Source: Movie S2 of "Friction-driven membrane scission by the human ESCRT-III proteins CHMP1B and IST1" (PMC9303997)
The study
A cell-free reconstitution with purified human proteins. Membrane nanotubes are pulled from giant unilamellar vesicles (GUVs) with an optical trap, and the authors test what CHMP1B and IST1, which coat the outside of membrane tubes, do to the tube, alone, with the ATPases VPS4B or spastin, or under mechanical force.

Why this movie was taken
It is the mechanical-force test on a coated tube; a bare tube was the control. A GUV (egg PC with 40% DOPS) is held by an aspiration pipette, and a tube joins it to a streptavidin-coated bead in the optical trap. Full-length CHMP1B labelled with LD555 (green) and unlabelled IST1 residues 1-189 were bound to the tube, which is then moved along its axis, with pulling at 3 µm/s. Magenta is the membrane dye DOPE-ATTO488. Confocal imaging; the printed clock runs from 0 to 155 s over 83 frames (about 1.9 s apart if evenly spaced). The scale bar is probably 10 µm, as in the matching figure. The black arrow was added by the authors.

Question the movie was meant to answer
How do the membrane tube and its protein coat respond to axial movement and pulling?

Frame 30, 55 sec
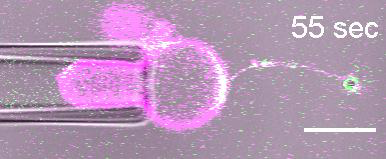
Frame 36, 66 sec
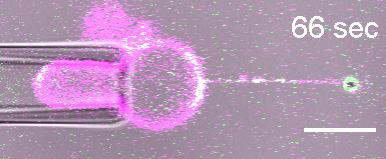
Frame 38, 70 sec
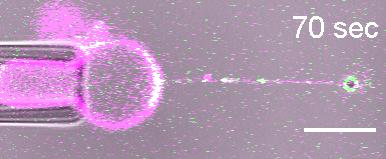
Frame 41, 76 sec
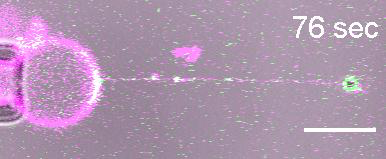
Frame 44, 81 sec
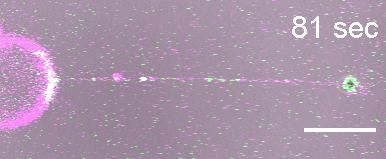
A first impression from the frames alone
The coated tube seems to have a finite tension-free length, about 0.5-0.6 of its resting length, reached both by buckling and by recoil. Seen: the intact tube rests at about 26.5 µm. When slack and bowed, its visible contour is about 15-16 µm (ratio about 0.58), and perhaps 12-13 µm in the deepest compression. After the break, the piece that spanned about 17 µm at rest (bead to brightest patch, if it broke there) recoils to 8.5-9.5 µm (about 0.5-0.55), then slowly to about 7 µm (about 0.4). Established: a bare fluid tube has no natural length and, with its tension gone, drains into the GUV or rounds up. Inference: two independent ways of removing axial load give a similar length, as expected if coat and membrane form an elastic composite with a preferred length that was already prestretched at rest, plus slow creep to shorter lengths. The notes treat buckling and recoil separately and do not make this comparison.

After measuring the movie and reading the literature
Coated tube shortens slowly; no fixed slack length
In one movie, a protein-coated membrane tube bows when pushed and springs back over seconds when it breaks, but its slack length keeps changing with time and history, so the movie does not show one natural length.

What the claim needs most, force against length, depth information and coated replicates, is not available. Everything here rests on one coated tube, two pushes and one break.

When this tube is pushed together it bows instead of reeling back into the vesicle, and when it breaks, the piece on the bead survives as a thin thread. The first reader proposed that both lead to one tension-free length, just over half the resting length. The events are real; the single length is not supported.

Bowing occurs in 2 of 2 pushes, with contours 3-15% longer than the end-to-end distance. The one bare tube stays straight from about 60 to 8 µm, although it moved much faster. The paper itself shows the bowing in Fig. 3B and names it in the legend of Fig. 3D.

The bowed length is no constant: 17.6 to 13.5 µm in the first push, 17.0 to 10.5 µm in the second. The tube is slack at 17.6 µm going in and taut at 15.5 µm coming out. The 27 µm 'resting' length is only where the pipette stood; the tube is as straight at 20 and 45 µm. The remnant measures 14.3, then 10.6, then about 9, and finally about 7 µm. The reader's value omits the first two frames. The last five may be a plateau, but near 0.38 of the patch's starting distance from the bead, not 0.55.

Projected lengths are probably lower bounds. Half to three quarters of the membrane light is missing in bows and returns on straightening. Loss of focus is the simplest reading, and it may account for the small drift during the hold.

I first thought the coated tube kept its membrane better than a bare one. That failed: over the same 20-45 µm range, light per length falls as steeply in the bare tube (-0.75) as in the coated one (-0.69). Uniform stretching also holds only in part. Two of four segments lengthen in proportion to the tube, one less and one more. What stands is that coat patches separate along the whole tube: the stretch between bead and third patch grows from 9.9 to 21.3 µm, which feeding of new membrane only at the vesicle would not give.

Endophilin-coated tubes were already described as viscoelastic, elastic at first and then friction-limited, and the source paper infers a rigid scaffold and lipid barrier. The best account is therefore ordinary: a coated tube that shortens more slowly than it is pushed. Whether elasticity sets a final natural length is untested.

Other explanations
1. Finite natural length, at any value (about 20%, including the 10% for 0.5-0.6). For: patch spacing rises with tube length; remnant at 6.9-7.9 µm in frames 79-83. Against: slack lengths run 17.6 to 10.5 µm; taut at 15.5 but bowed at 17.6.

2. Friction-limited fluid tube without elasticity (about 15%). For: slow shortening, hysteresis, and the bare tube's similar light slope. Against: patches separate along the whole tube, whereas new membrane entering only at the vesicle would leave bead-side spacing unchanged; bead-to-third-patch distance grows from 9.9 to 21.3 µm.

3. Tilt and focus loss shorten the apparent lengths. Very likely contributes (85%), may explain the drift within the hold, and is not the whole story. For: 50-75% of membrane light is missing in bows and returns. Against: that this is focus is inferred from 2D pixels only.

4. Flow from the moving pipette bends tube and remnant; may contribute. For: both lean upward. Against as sole cause: bow persists in the hold at frames 58-63.

5. Remnant came from another part of the tube (about 20%). Against: patch position in frame 73 and the authors' arrow.

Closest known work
Nearest: PMC5576516 (passages opened), Simunovic 2017, endophilin-scaffolded tubes. Same: viscoelastic response, elastic lengthening at a fixed number of lipids at short times, then friction-limited flow. Different: extension with force measured; there the scaffold moves with the vesicle at unchanged radius. Left as new here: the time course of compression and recoil in one CHMP1B-IST1 tube, and patches separating all along it.

PMC9303997 (source, passages opened): bending on pushing, resistance to retraction, immobile coat, slowed lipid diffusion, scission; no contour or recoil measurement.

PMC12778047 (passages opened), 2026 review: restates CHMP1B-IST1 resisting extension and breaking at the coat edge; no natural length in the passages read.

PMC7260177 (passages opened): core ESCRT-III on nanotubes; no compression or recoil test in those passages.

PMC6876568 (reticulon) and PMC7260168 (helical ESCRT-III tubes): abstracts only.

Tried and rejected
Membrane retention by the coat, judged from light against length: first seemed steeper than the bare tube (-0.69 versus -0.26 over 9-70 µm), but the ranges differed; in the matched range the bare tube gives -0.75. Withdrawn. The coated slope is also only -0.48 in frames 1-29 (-0.34 with a wider window). Uniform stretch: only 2 of 4 segments are proportional. Automatic remnant-tip finder: noise-limited. Saturation as cause of dim bows: rejected. Wider windows to recover bow light: no recovery. S1 as recoil control: no break. S4: refused.

